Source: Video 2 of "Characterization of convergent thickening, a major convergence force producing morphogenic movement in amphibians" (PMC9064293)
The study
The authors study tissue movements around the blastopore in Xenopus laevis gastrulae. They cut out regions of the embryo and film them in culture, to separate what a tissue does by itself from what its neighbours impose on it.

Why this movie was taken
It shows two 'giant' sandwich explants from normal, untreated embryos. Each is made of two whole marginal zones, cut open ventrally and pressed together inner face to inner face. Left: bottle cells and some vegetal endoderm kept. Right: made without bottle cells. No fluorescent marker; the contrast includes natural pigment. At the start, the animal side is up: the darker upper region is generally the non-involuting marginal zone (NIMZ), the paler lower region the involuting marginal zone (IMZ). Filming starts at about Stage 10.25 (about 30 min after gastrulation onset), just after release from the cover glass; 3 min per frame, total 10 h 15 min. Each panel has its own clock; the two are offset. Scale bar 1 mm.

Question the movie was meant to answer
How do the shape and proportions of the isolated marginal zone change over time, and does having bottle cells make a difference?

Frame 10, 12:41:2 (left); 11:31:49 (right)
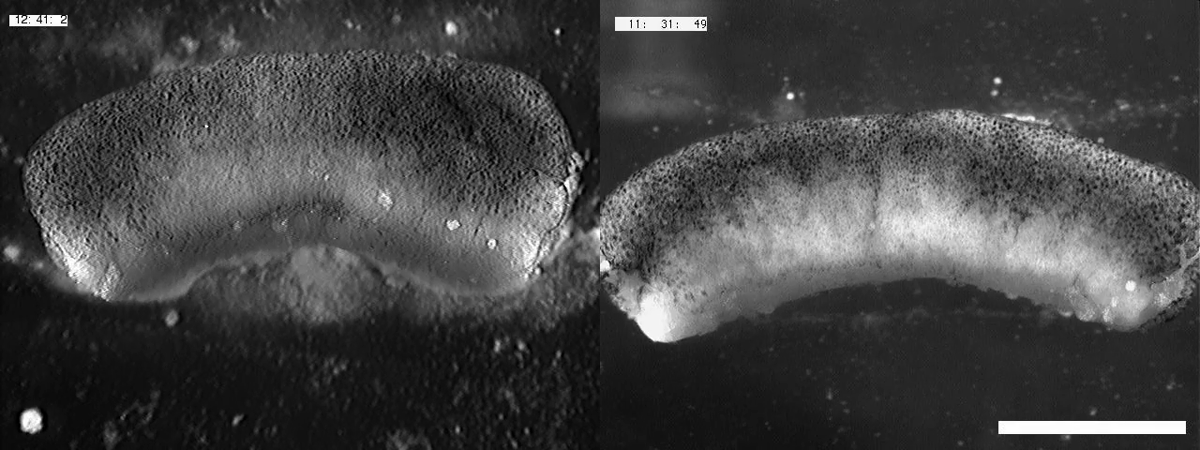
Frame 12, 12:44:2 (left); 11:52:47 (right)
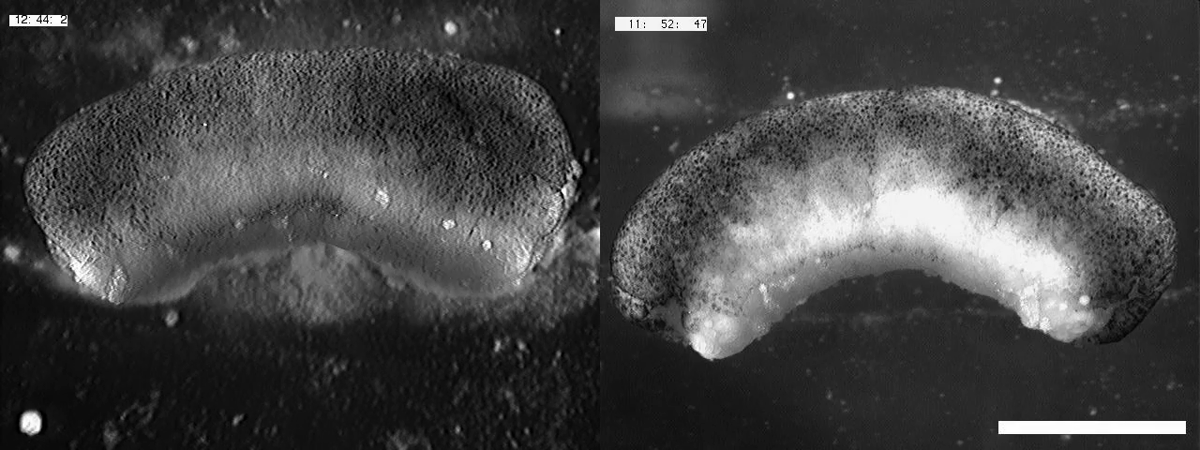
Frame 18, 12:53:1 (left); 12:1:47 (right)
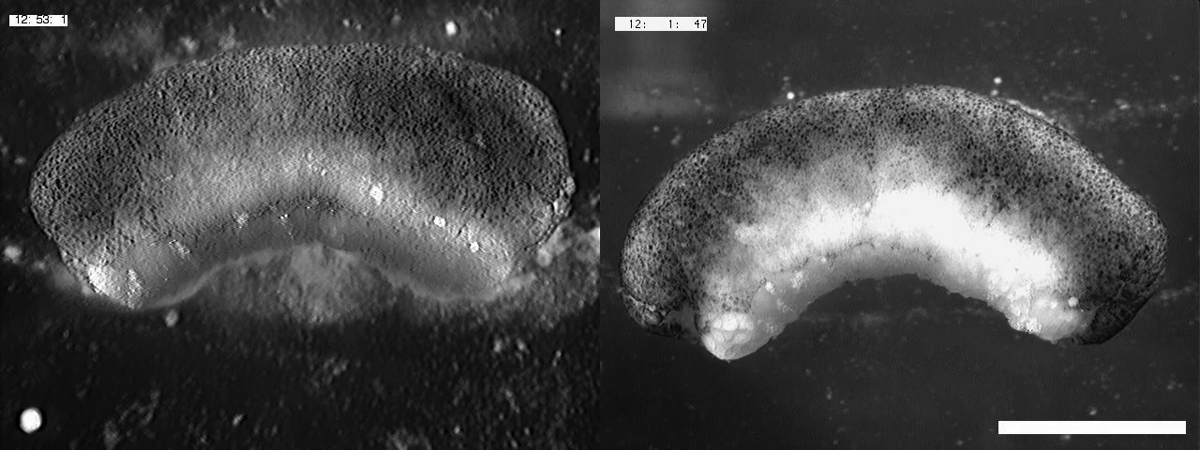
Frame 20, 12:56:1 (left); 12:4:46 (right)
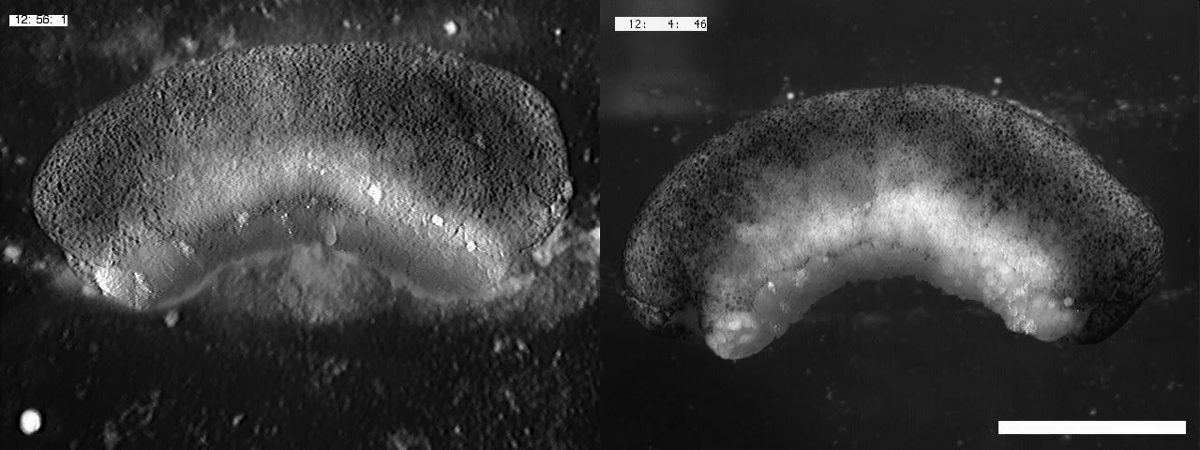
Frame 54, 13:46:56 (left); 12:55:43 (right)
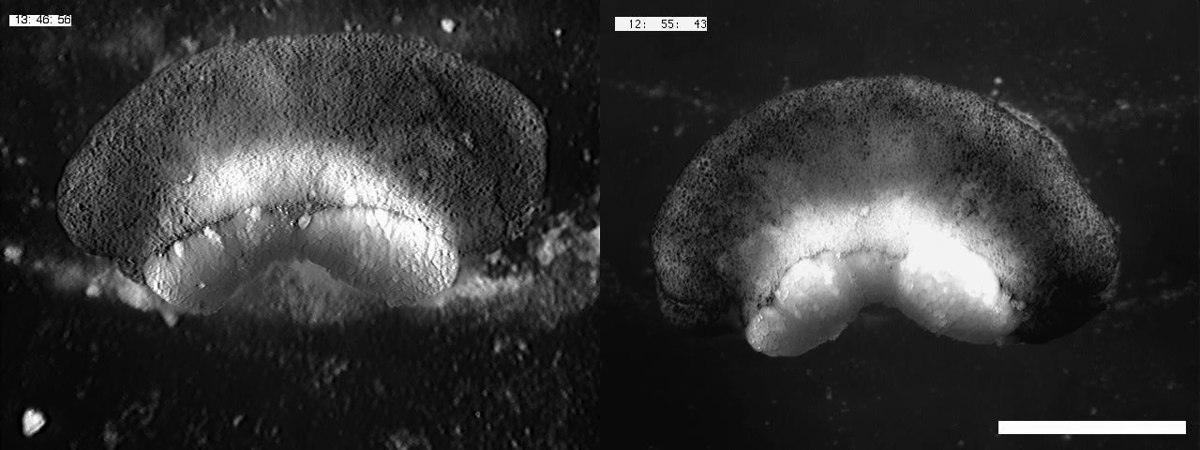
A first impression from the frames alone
A bottle-cell-like dark line appears, spreads and disperses in the explant made without bottle cells. Seen: broken dark flecks appear at the IMZ's vegetal boundary by about frame 12. They join into a line running from mid-length toward both ends by frames 35-57, then break up at mid-length by frames 69-80 as dark-flecked tissue advances between the lobes. The left explant shows the same order. Established: bottle cells constrict dorsally first, then laterally and ventrally, and later respread. Inference: some bottle cells escaped removal, or cells next to the cut took on apical constriction. Either would weaken this explant as a bottle-cell-free control. A pigmented groove where two tissues bulge apart could look the same.

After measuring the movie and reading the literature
"Bottle-cell-free" explant shows a bottle-cell-like pigment line
In the one filmed frog-embryo explant labelled 'without bottle cells', a dark pigment line forms near the lower margin and later disperses, much as bottle cells do, probably because some of those cells were left in, although cell identity was not tested.

Bottle cells are surface cells that shrink their outer faces at the start of frog gastrulation; their pigment forms a dark line, and they later spread out again (established knowledge; the paper speaks of 'blastopore pigment line formation'). What follows rests on one explant, and no test of cell identity was possible.

The right explant of Video 2 is labelled as made without bottle cells. It nonetheless forms a dark line. Faint flecks lie along the vegetal edge of the fine epithelium in the first frames but are not measurable above texture. In frames 20-35, where neighbouring bands are little saturated, 0.33 to 0.50 of the traced line is dark against at most 0.26 in any band. The earlier joining phase straddles a splice between frames 11 and 12 with an 18-minute excess gap, so onset and mid-length-first spread are only loosely supported.

Over frames 20-32 the strip just above the line shortens in projection by about a quarter, in 9 of 9 segments and at three flow settings, while epithelium farther away does not. This fits contraction, but a sheet tilting into a groove could look the same, and the test was not repeated in an explant known to keep bottle cells. Flow at frames 36-48 and 58-70 was inconclusive, so respreading is not measured. By eye, the line breaks into separate dark flecks carried on tissue advancing between the lobes, which a groove alone would not give. Fading over the right lobe is saturation and was ignored.

Two of five other movies, dorsal explants of a type that keeps bottle cells, show the same sequence. One with few bottle cells shows isolated dark stars, and a double IMZ shows no line. Against a simple rule, a ventralized giant of a type that keeps bottle cells shows only short patches.

Leftover bottle cells are the simplest account, at about 65%. The construction caption says 'some or all' were removed; the main text omits this, and the supplementary figure shows the line unremarked. The chief rival is contraction of the epithelium over the IMZ without bottle-cell identity, which the paper documents in Figure 4. Newly induced constriction has no positive evidence.

If leftover cells are right, this explant is a reduced-bottle-cell control rather than a bottle-cell-free one. The authors' conclusion need not fall: they also cite earlier removal experiments, and I did not compare convergence rates. This is a caveat on one control, not new biology.

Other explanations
(a) General contraction and retreat of superficial epithelium over IMZ, independent of bottle-cell identity: about 17%. FOR: the paper shows animal-cap epithelium doing this over deep IMZ and respreading on NIMZ (Figure 4 and Video 12 caption); the rim below the line widens from about 17 to 32 px in frames 2-20. AGAINST: in Figure 4 epithelium over IMZ stays contracted, whereas here flecked cells spread vegetally. Videos 11 and 12 were not opened.
(b) Newly induced apical constriction beside the cut: about 8%. FOR: cannot be excluded without lineage label. AGAINST: flecks in the first frames; a rim lies between them and the cut; the freshly cut double IMZ explant forms no such line on the exposed face, though it is ventral and its film starts at G+1 h.
(c) Pigment or shade gathered in a groove between bulging tissues, as the whole story: about 8%. FOR: predicts the line and, by foreshortening, the measured shortening. AGAINST: faint flecks precede the lobes; dark material leaves as separate flecks on advancing tissue. It may well add to the line at the lobes.
(d) Display artefact: about 2%. Saturation and lighting steps distort contrast but do not make moving flecks.

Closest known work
Nearest opened: PMC9064293 (source, passages): it shows this explant with the line visible, and discloses incomplete removal in general; the Video 6 caption names bottle-cell retraction, spreading and pulling of neighbouring epithelium. Left as new: only the remark that this particular 'without' explant displays a bottle-cell-like line.
PMC5896886 (Shook et al. 2018, opened by keyword passages): giants that include bottle cells, cut just below the cell-size transition above which most form; dorsal bottle-cell respreading marks stage 11. Same behaviour, in explants meant to contain them.
Hardin and Keller 1988 and Keller 1981 (not opened; as cited): constriction, respreading, and removal not changing blastopore closure rate.
PMC5589415 (search hit, not opened): endoderm ingression resembling bottle cell formation.

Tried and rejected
Object counts at mid-length: contaminated by the dark cut edge before frame 64, not used; from 64 to 92 the total dark area fell, then rose at 106, so they give no support to re-expansion. Automatic rim width: plausible at frames 2, 12 and 20 (17, 24, 32 px), unstable later. Line contrast at frame 2 not above bands, at frame 8 marginal. Flow at 36-48 and 58-70 inconclusive. Not run: flow in an explant that keeps bottle cells; convergence rates with versus without bottle cells; section or stain (impossible here).

